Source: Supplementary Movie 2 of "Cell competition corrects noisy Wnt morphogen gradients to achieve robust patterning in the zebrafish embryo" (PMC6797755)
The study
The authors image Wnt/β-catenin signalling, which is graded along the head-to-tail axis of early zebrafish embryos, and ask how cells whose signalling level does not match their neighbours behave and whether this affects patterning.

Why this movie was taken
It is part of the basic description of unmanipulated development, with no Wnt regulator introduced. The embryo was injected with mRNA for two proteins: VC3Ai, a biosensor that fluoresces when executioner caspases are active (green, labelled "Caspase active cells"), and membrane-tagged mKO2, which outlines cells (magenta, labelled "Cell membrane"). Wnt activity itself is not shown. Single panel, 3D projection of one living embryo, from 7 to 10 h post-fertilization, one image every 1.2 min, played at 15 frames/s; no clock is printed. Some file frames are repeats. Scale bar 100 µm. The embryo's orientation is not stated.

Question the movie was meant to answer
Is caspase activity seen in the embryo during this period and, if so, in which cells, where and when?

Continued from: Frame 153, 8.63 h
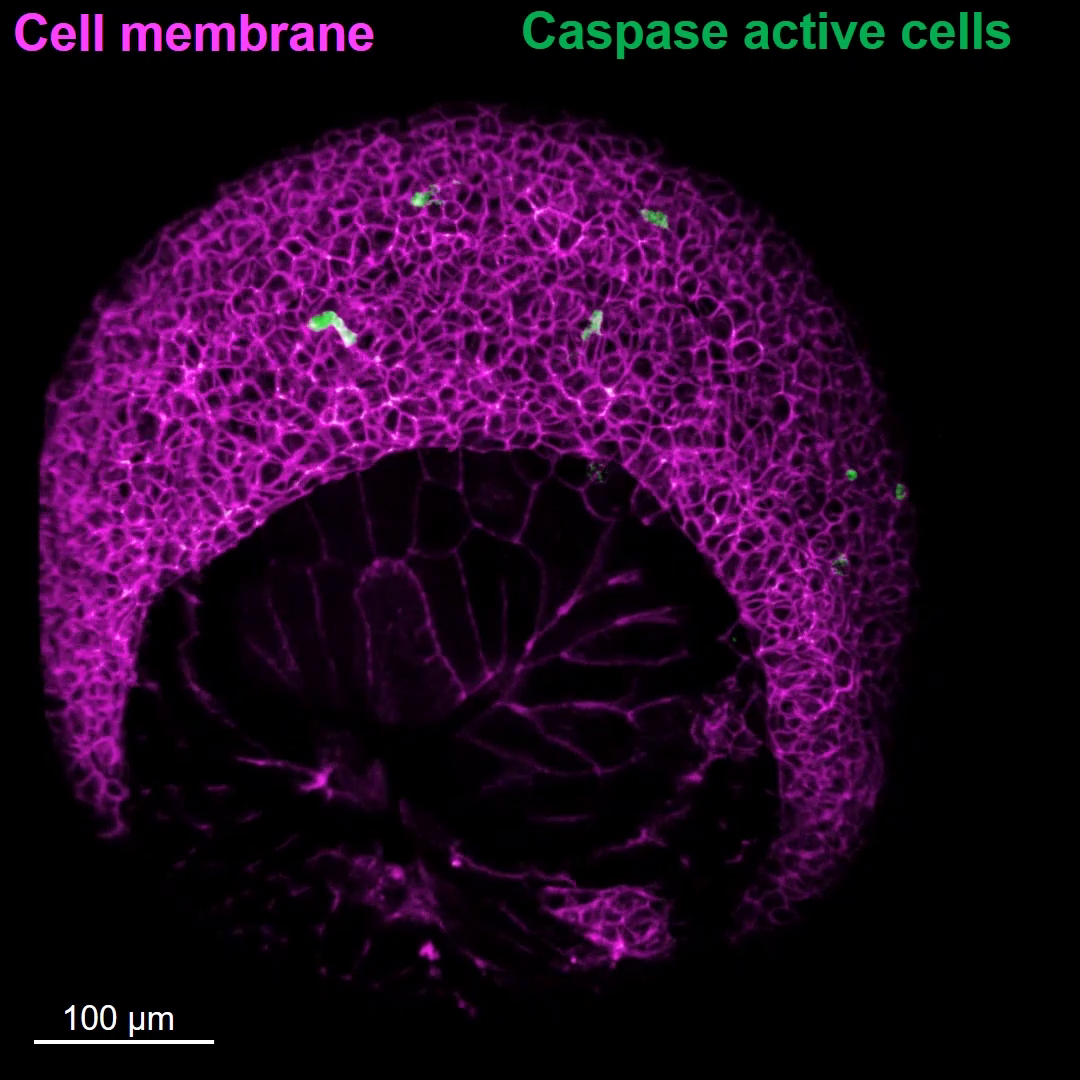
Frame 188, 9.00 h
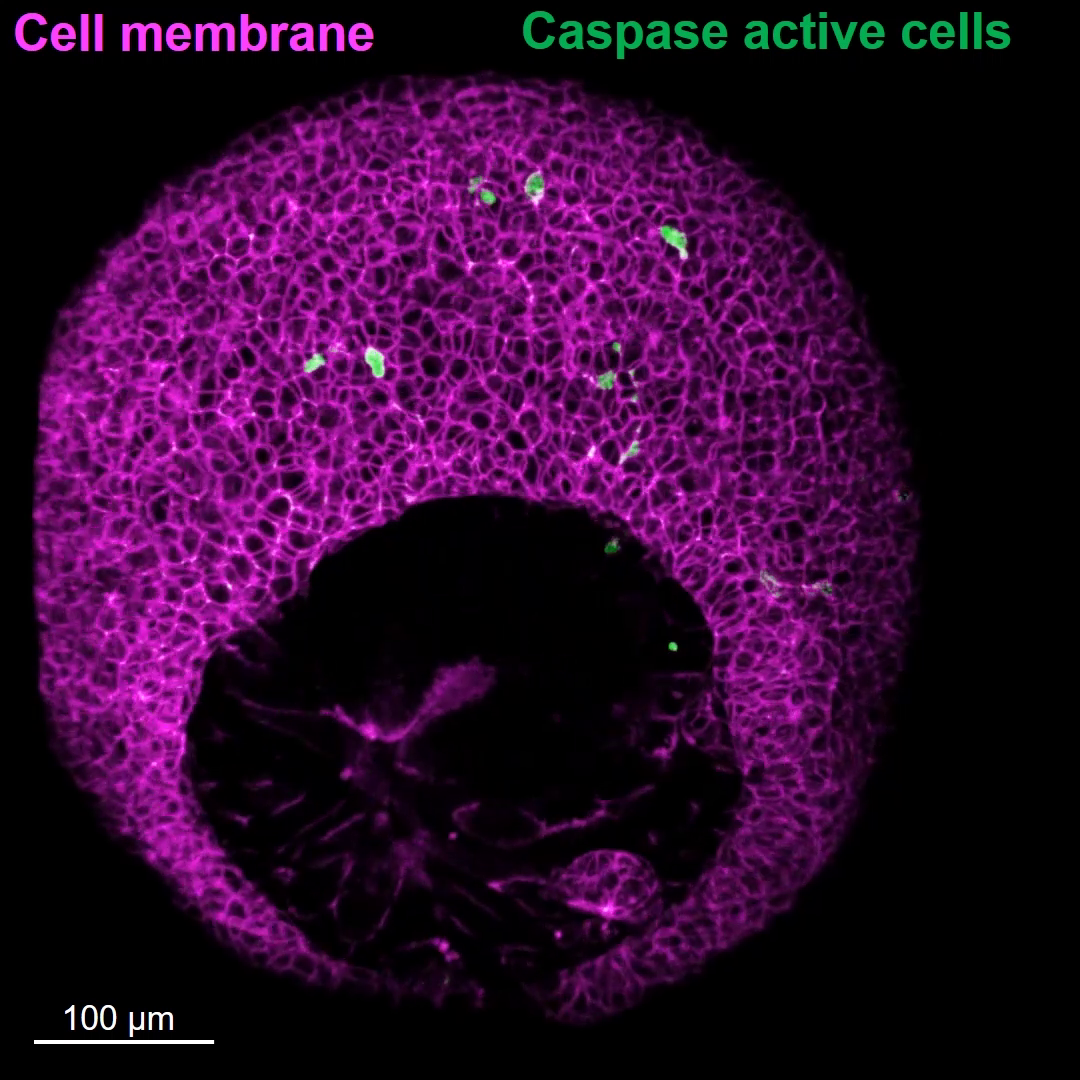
The embryo is closing over its yolk while scattered dying cells break up within an otherwise continuous tissue. The near deep-cell margin advances about 30 µm vegetally, and the flanks become visible until they nearly meet, as the far side of the ring-shaped margin comes into view. The enveloping-layer cell followed earlier keeps narrowing at its leading edge, to about 45 µm by 8.90 h. Beside it the hub shows a club of membrane by 8.88 h, as it did at 8.25 h, each time as nearby borders leave the imaged depth, so it may be a deeper view of folded leading ends or yolk membrane. The larger, farther cluster of possible forerunner cells becomes rounder, while the smaller one is pressed against the margin.

One VC3Ai-positive mass splits by 8.76 h into two bodies that separate to about 35 µm, dimming and recovering on the way, and the more central site breaks into several pieces, consistent with apoptotic fragments being moved by neighbours. A second body appears beside the animal-side site at 8.79 h and strengthens, either another death or a fragment. The small round body ahead of the margin returns by 8.74 h on the path of the fragment shed near 7.3 h, so that debris has probably persisted rather than been digested. Activation remains sporadic, with no spreading front.

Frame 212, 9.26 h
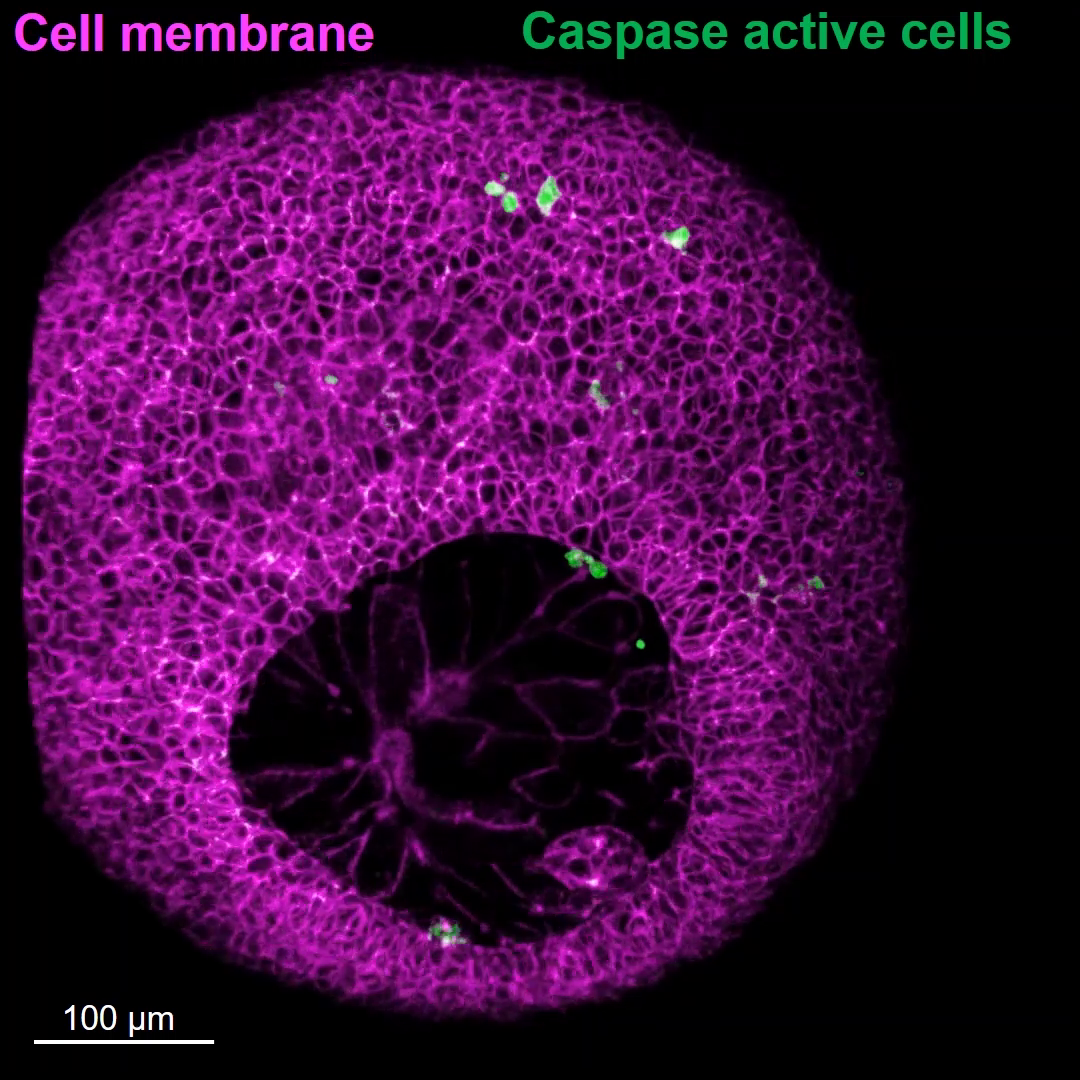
The whole ring of the deep-cell margin is now in view, and it tightens around the yolk by roughly 50 µm in width, the purse-like narrowing expected of late epiboly. Inside it, the enveloping layer comes back into the imaged depth. From 9.09 h its elongated cells show up one after another, tapering toward the hub, which resolves into a small oval outline. The cell followed since before 9.00 h now meets this hub with a leading edge of only about 25 µm at 9.11 h and 15–20 µm at 9.26 h, so single-cell narrowing supports crowding of leading ends at a shrinking edge. The smaller cluster of possible forerunner cells flattens against the margin and can no longer be told apart from it, while the larger cluster stays ahead.

VC3Ai-positive sites still turn over independently. At the deep-cell margin, one weak speck becomes a multi-lobed cluster by 9.09 h. At the far side of the ring, faint debris becomes clearly positive and granular, probably another apoptotic cell. The animal-side bodies brighten and compact. One member of the separated pair is lost at 9.09 h, briefly returns and fades, and the other fades by 9.22 h; clearance is possible, but membranes there blur too, so loss from the imaged depth is equally likely.

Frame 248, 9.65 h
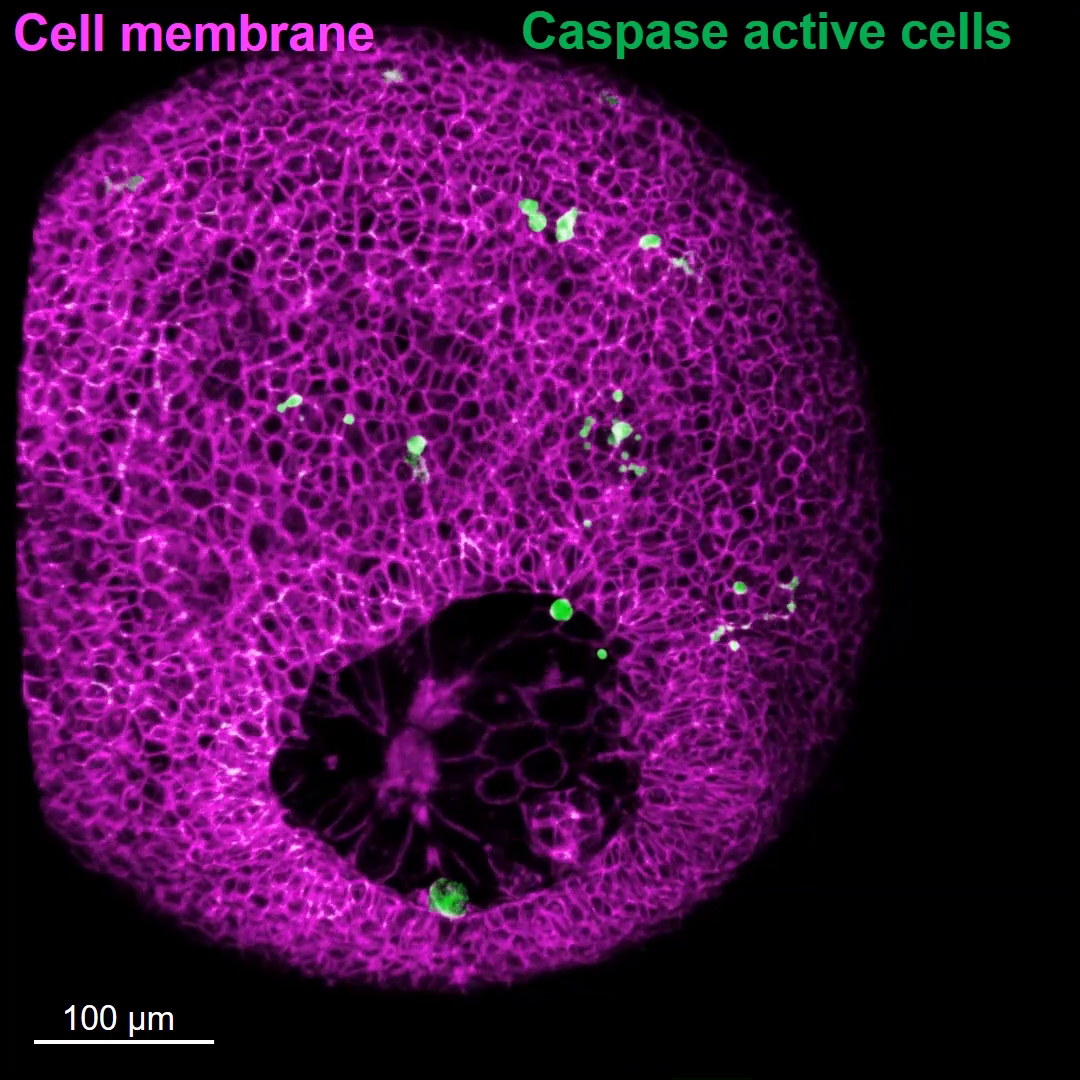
The deep-cell ring keeps tightening over the yolk, narrowing its opening from about 255 to 205 µm as epiboly nears completion. Beneath the converging enveloping-layer borders, the small oval outline fills into a broader membrane patch by 9.45 h, as if this epithelium's leading ends were closing ahead of the deep cells, though blur could contribute. The possible forerunner cells compact from about 58 to 43 µm across, further favouring that identity.

VC3Ai-positive material at the margin consolidates. The multi-lobed cluster becomes one smooth sphere by 9.58 h, while the granular debris opposite brightens into a rounded, 20 µm body by about 9.45 h. Coalescence within a phagocytic compartment is possible; rounding of dying cells would look similar.

Within the cap, one central-flank site scatters into many beads. Several dim bodies near the former pair regain signal from 9.32 h, favouring depth loss over clearance. Faint new sites appear at the animal and lateral edges after 9.45 h, through activation or rotation into view. The membrane mesh stays closed, so apoptosis remains scattered.

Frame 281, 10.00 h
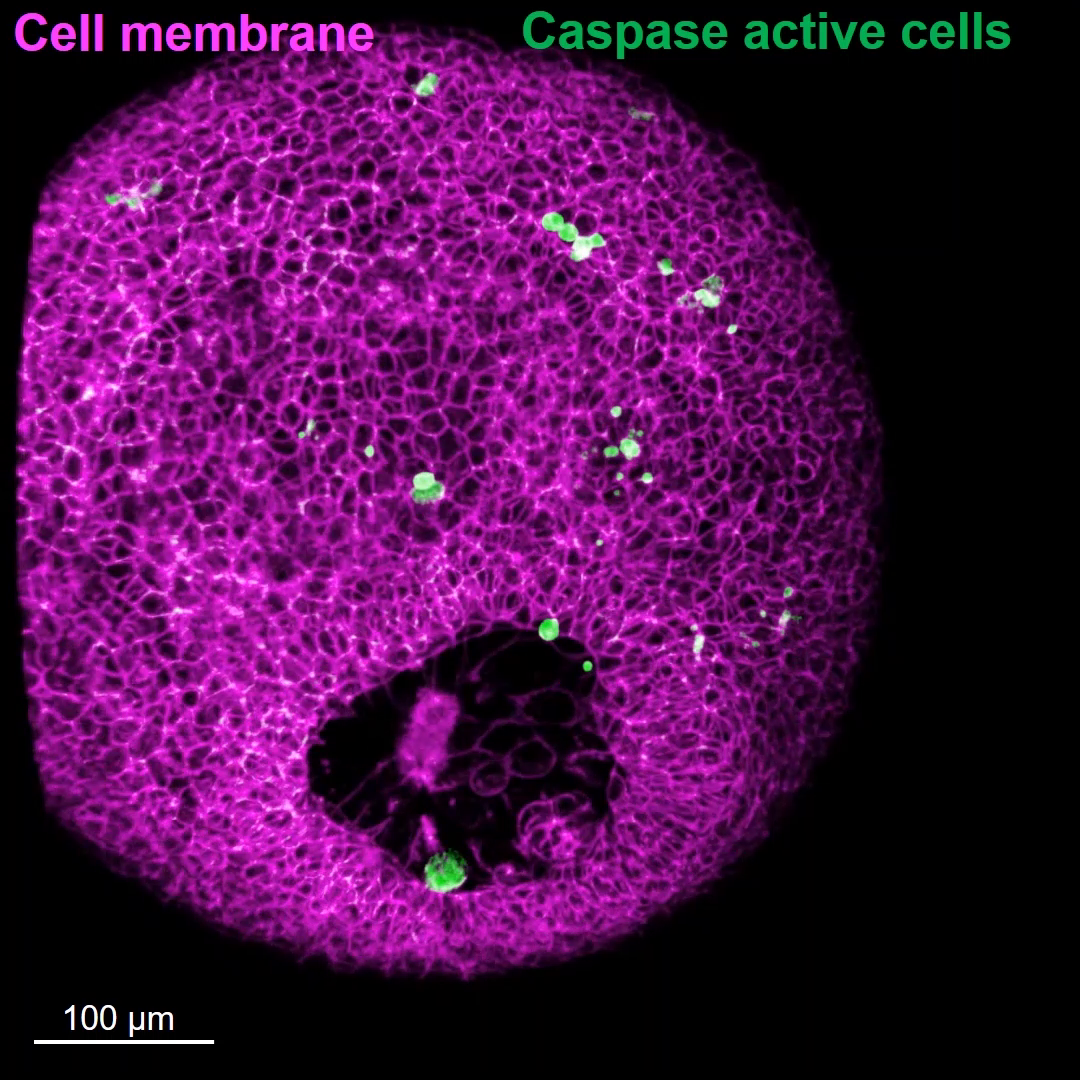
The deep-cell ring keeps closing, its opening narrowing from about 205 to 170 µm, so epiboly is still unfinished at 10 h. Ahead of it, two thick membrane patches at the enveloping-layer hub merge by 9.88 h into one rod about 50 µm long as the borders radiating from it fade. This fits leading ends crowding at a nearly closed edge. Yolk-cell membrane could also contribute, because in other work it folds and is taken up just ahead of that edge (PMC8585776), and so could imaging depth. The possible forerunner cluster now lies almost against the margin, its internal borders less distinct.

Apoptotic bodies mostly persist. The paired animal-side bodies join into a chain, and a neighbouring site becomes bright and granular by 9.83 h. A central body dims, then brightens and widens into two lobes, while the margin's sphere shrinks and recovers. The faint animal-edge site is now clearly VC3Ai-positive, favouring real activation, though rotation may help. The small shed body is still ahead of the margin at undiminished brightness.

Caspase activation therefore occurs in this embryo without any introduced Wnt regulator, in scattered cells at different times and without opening visible gaps. Whether these cells have mismatched Wnt activity cannot be told here.

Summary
This embryo completes most of epiboly while a few of its cells die. At 7.00 h its deep cells form a cap over the yolk. Their ring-shaped margin comes into view farther round each flank, is visible all the way round by about 9.1 h, and narrows from about 250 µm at 9.26 h to 170 µm by 10.00 h. Ahead of it, enveloping-layer cells converge on a hub; one has a leading edge shortening from about 63 µm at 8.40 h to 15–20 µm at 9.26 h. The hub becomes a membrane rod by about 9.88 h, probably crowded leading ends.

VC3Ai reports executioner-caspase cleavage. One fragmented site is already positive at 7.00 h, then brightens, rounds and breaks apart by 7.48 h. Separate cell-sized sites are positive by 8.25 h, and about ten groups of bodies are present at 10.00 h. They bead, split, round up and move, as expected of apoptotic cells handled by neighbours. The mesh shows no lasting gap, so the tissue apparently absorbs these losses while spreading. Much of the fading and recovery reflects imaging depth.

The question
Yes: caspase activity occurs without introduced Wnt perturbation, and the movie shows this clearly for this embryo. Positive cells or fragments are sparse and scattered through the deep-cell cap, from the animal side to the margin, with no spreading front. The frames at 7.00, 7.48, 8.25, 9.26 and 10.00 h show it best.

Where and when are answered only partly. Positive sites increase, but the death rate may not, because debris persists, more tissue comes into view and biosensor level may change. Layer and cell fate are uncertain. Wnt activity is not shown, so mismatched signalling remains a hypothesis. The embryo was injected and there is no caspase-blocked comparison here, and one embryo cannot establish frequency.

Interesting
Apoptotic material is moved and persists. The original pair separates from about 24 to 40 µm in about 3 min near 7.85 h. One small body, shed near 7.3 h, can probably be followed ahead of the margin to 10.00 h; it vanishes several times and returns to the same brightness, twice as enveloping-layer borders leave and re-enter view, so vanishing is not digestion. Neighbours probably push or engulf fragments; I am moderately sure, and enveloping-layer cells do so in other work (PMC13522565). Mosaic membrane labelling with an acidification reporter would identify the phagocytes and time digestion.

The enveloping layer appears almost closed at 10.00 h while the deep-cell opening is still 170 µm wide. Membrane at the hub may be narrowed leading ends or yolk membrane being folded and taken up ahead of them (PMC8585776); I am unsure how much is blur. Yolk-only membrane labelling with endocytosis markers would test this.

Two clusters of possible forerunner cells occur. The smaller, seen from 7.00 h, meets the deep-cell margin and is lost in it by 9.26 h; the larger, seen from about 7.9 h, stays ahead and compacts. Margin cells nearby become densely packed and elongated, which may be dorsal convergence; I am moderately sure, since oblique viewing also crowds cells. A dorsal reporter, *sox17* and cell tracking would settle it.

